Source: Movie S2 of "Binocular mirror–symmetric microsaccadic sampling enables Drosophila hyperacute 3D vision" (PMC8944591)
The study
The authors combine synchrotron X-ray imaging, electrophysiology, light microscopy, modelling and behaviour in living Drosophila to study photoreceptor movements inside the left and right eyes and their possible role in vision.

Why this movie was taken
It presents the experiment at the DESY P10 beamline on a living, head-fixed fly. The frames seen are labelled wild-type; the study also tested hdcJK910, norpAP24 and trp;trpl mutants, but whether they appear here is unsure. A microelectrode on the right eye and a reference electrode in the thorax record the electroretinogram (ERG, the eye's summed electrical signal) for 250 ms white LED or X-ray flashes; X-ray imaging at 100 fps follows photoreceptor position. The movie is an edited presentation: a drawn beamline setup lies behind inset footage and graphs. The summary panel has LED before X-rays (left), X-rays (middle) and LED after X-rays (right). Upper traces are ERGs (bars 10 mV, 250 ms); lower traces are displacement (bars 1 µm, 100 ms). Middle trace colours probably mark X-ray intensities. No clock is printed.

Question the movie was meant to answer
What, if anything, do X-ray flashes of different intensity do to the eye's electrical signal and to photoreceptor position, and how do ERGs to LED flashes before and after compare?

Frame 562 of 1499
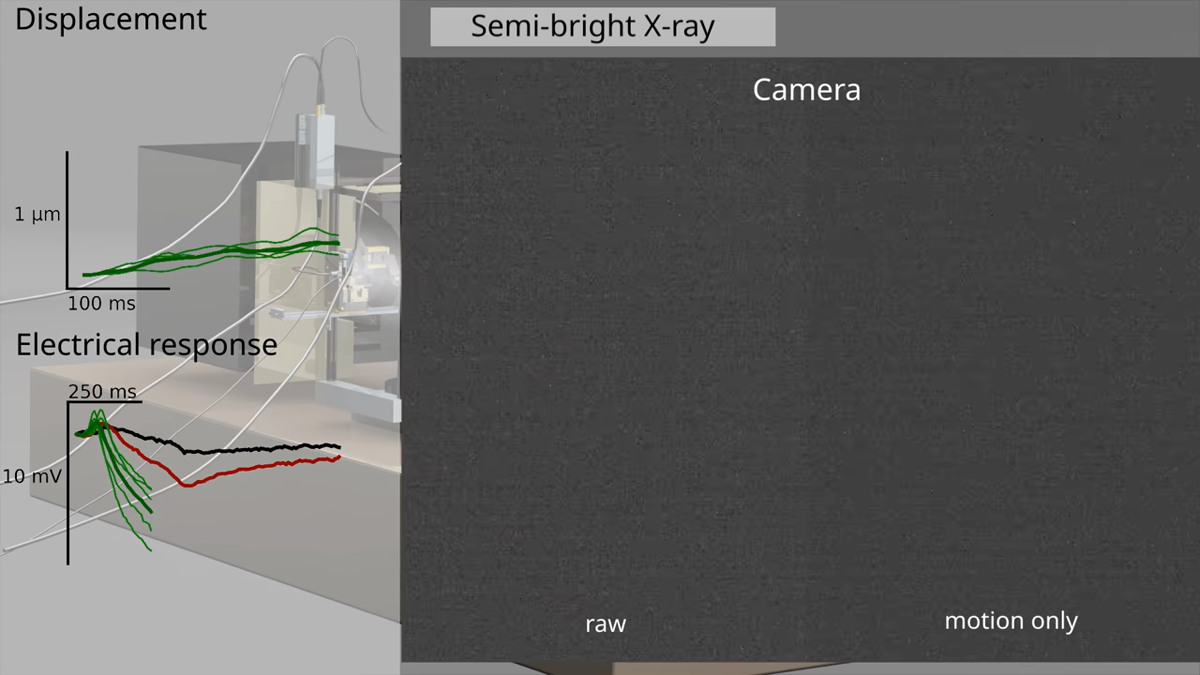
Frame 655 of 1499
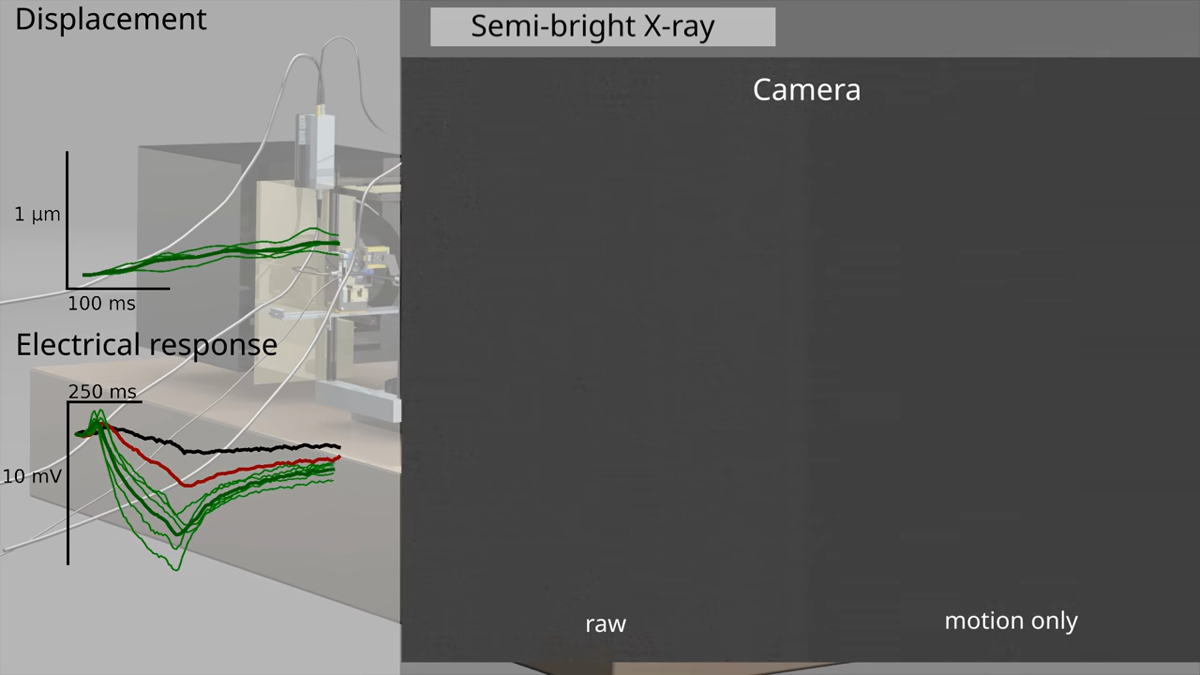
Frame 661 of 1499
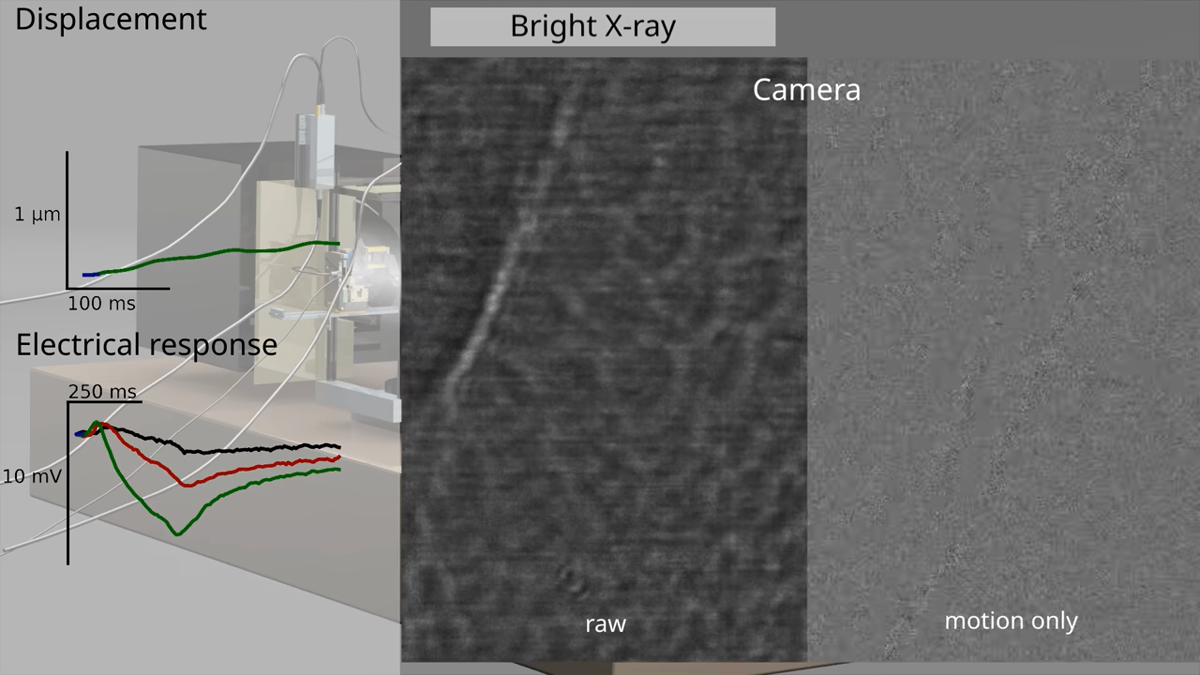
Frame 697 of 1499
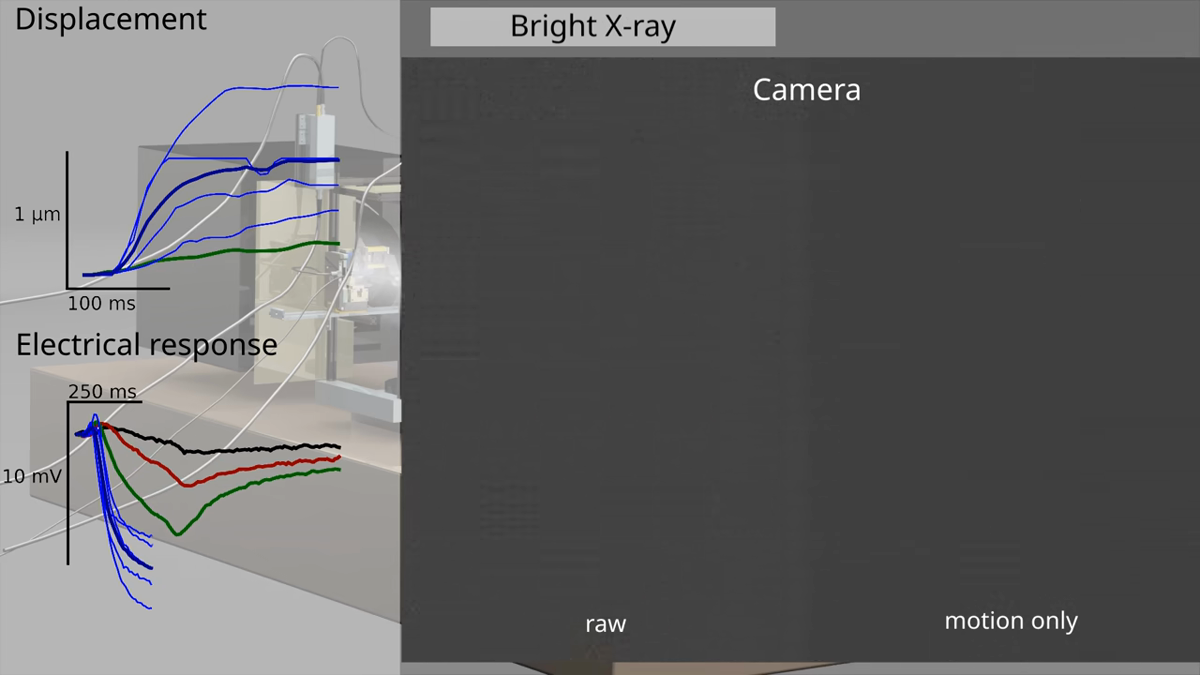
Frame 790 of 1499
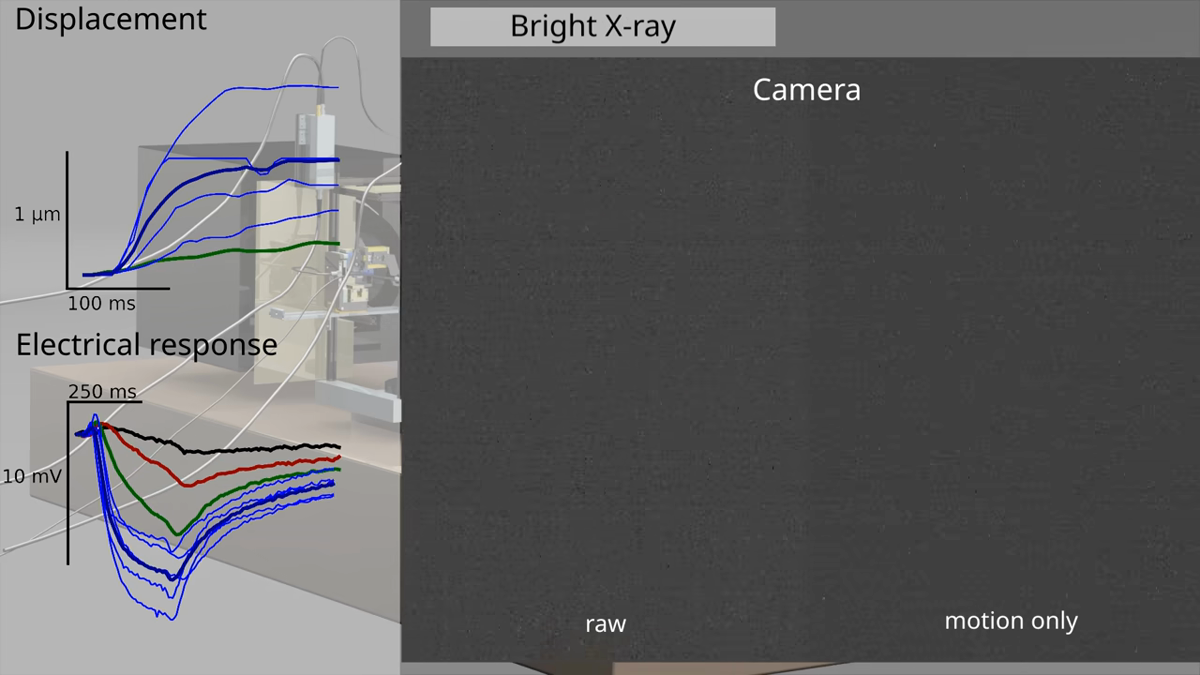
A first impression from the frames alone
Photoreceptor movement and eye voltage scale differently with X-ray intensity. Seen: from semi-bright to bright X-rays, average displacement rises from about 0.23 to 0.84 µm, while the peak ERG rises only from about 6.3 to 9 mV. The next step adds about 1.5 mV but only about 0.06 µm, and the last adds about 0.4 µm, inflated by one recording. Known: in other work, contraction needs phospholipase C but not TRP or TRPL activity, so movement and voltage need not match. Inference: semi-bright X-rays may open enough channels for a near-LED-sized ERG while cleaving too little PIP2 to overcome tissue stiffness, giving movement an apparent threshold. The ERG sums a whole illuminated eye and the tracking follows a small field, so unequal sampling could also do this. So could tracking that underestimates movement in noisy, dimmer images.

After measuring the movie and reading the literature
Eye voltage and photoreceptor movement scale differently
As X-ray flashes brighten, a fly eye's electrical signal grows at lower intensity than the measured movement of its light-sensing cells; the paper already plots both curves, and the tracking method as described can exaggerate the gap but, in a noise-matched test, did not fully account for it.

When light, or here X-rays, activates a fly photoreceptor, phospholipase C cleaves the lipid PIP2. Ion channels open, giving voltage, and the cell contracts, giving movement. The first reader noticed that the two do not grow in step.

The mechanism could not be tested: there are no PIP2 measurements, original detector frames or per-fly tables here. The plotted mismatch is confirmed. From semi-bright to maximal flashes, average movement is 0.23, 0.83, 0.87, 1.25 µm and ERG 6.2, 8.9, 10.4, 11.8 mV. In Fig. 2G-H, if matching symbols are matching flies, 4 of 4 wild-type flies show a smaller fraction of their movement than of their voltage at the semi-bright flash. A fifth fly has only an ERG. The hdc mutant shows the same direction in averages only.

The paper already plots both dose-response curves. The shift is about half a log unit by eye. Its text says movement closely followed the ERG and, where read, does not discuss the difference.

How much is measurement? The published recipe matches successive frames by whole-pixel position and sums the steps. In my simulation it loses slow movement: a 5-pixel movement read about 4 when quick, but 0.15-1.7 when slow at low to moderate noise. The dim-flash trace also starts at once and leads the very-bright one for about 30 ms, and blind norpA flies show small false movement at that intensity. So the dimmest resolved movement value is unreliable.

But tracking did not explain everything. With noise matched to the movie, quick movement was not reduced (3.98 against 3.76 pixels). A slow movement with semi-bright noise read 2.27 (linear 1.93), against 2.42 for an intermediate one with bright noise, an expected ratio of 0.8-0.94 against the observed 0.28. A smaller true movement at the dim flash is therefore likely, though noise was probably overmatched, frames are compressed, and some graphs used a subpixel method. Zero and 1.4-pixel movements were indistinguishable at that noise.

A real gap need not mean a PIP2 threshold. Movement is slower than voltage, tracking covers a chosen field, and averages mix four and five flies. Visible-light work reports similar intensity functions for voltage and movement, and Movie S1 shows no sharp step, although without ERG or flux. My re-tracking of the panels found no intensity trend.

Verdict: real in the plots, four wild-type flies, already plotted by the authors. Some true lag is more likely than not; its cause is open. Nearest earlier work is PMC5584993; only the explicit comparison and the tracking caveat are added here.

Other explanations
1. Higher PIP2 demand for movement than for channels, against tissue stiffness (first reader; about 20 %). For: trp;trpl moves without ERG and norpA does neither; noise-matched test does not erase the gap. Against: no PIP2 or stiffness measured; visible-light work with subpixel tracking reports similar V/logI and µm/logI functions, and twitches in 2 of 21 eyes to flashes of 1-3 photons; no sharp step in Movie S1.
2. Tracker dead zone for slow movement plus noise floor (about 35 % as main cause). For: checks, early creep, norpA floor, step-like traces. Against: a check as above; possible subpixel method.
3. Timing: movement about 3x slower than voltage, so a 250 ms flash may catch voltage closer to its limit (contributor, about 40 %). Against: the semi-bright ERG is also still growing at flash end.
4. Unequal sampling or fly sets (contributor). For: 4 movement against 5 ERG flies; if symbols match flies, the fly with the smallest ERG at the three brightest intensities has the largest movement. Against: 4 of 4 flies show the gap internally, so averaging different sets is not the sole cause.
5. ERG contamination by capacitive charging. Strongest at maximal intensity; after subtraction norpA residual at semi-bright is only about 0.3 mV, too small.
6. Dead-tissue heating or shrinkage: rejected by dead and norpA controls.

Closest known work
Nearest: PMC8944591 (source, opened): Fig. 2G-H contain both dose-response curves from these recordings; what is left is only the explicit comparison between them and the tracking caveat.
PMC5584993 (eLife 2017, opened at relevant passages): visible-light rhabdomere movement against R1-R6 voltage over intensity, wild type and hdc; movement slower than voltage, sigmoidal with logI, 'similar' V/logI and µm/logI functions, hdc right-shifted. Differs: 10 ms local flashes, intracellular voltage, subpixel tracking. It cites Hardie and Franze 2012 for PIP2 contraction; not opened.
PMC8894348 (opened by keyword): microsaccade imaging; no joint ERG-movement intensity curve in passages seen.
PMC4712823 (only search opening seen): calibrated light-driven PIP2 depletion.

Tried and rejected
Tracking as a complete explanation: not supported by the noise-matched test, so I lowered it from my first estimate of 65 % to 35 %. Noise simply shrinking movement: rejected for quick movement (3.98 against 3.76 px); noise also adds false movement. Re-measuring from camera panels: control passed but no intensity trend, uninformative (first attempt failed on a software argument). First digitising script failed, replaced by a check. A single proportional relation across flies: not supported by published symbols, symbol identity assumed. Movie S1 as replicate: no ERG or flux. Searches found no published PIP2 threshold separating contraction from current.

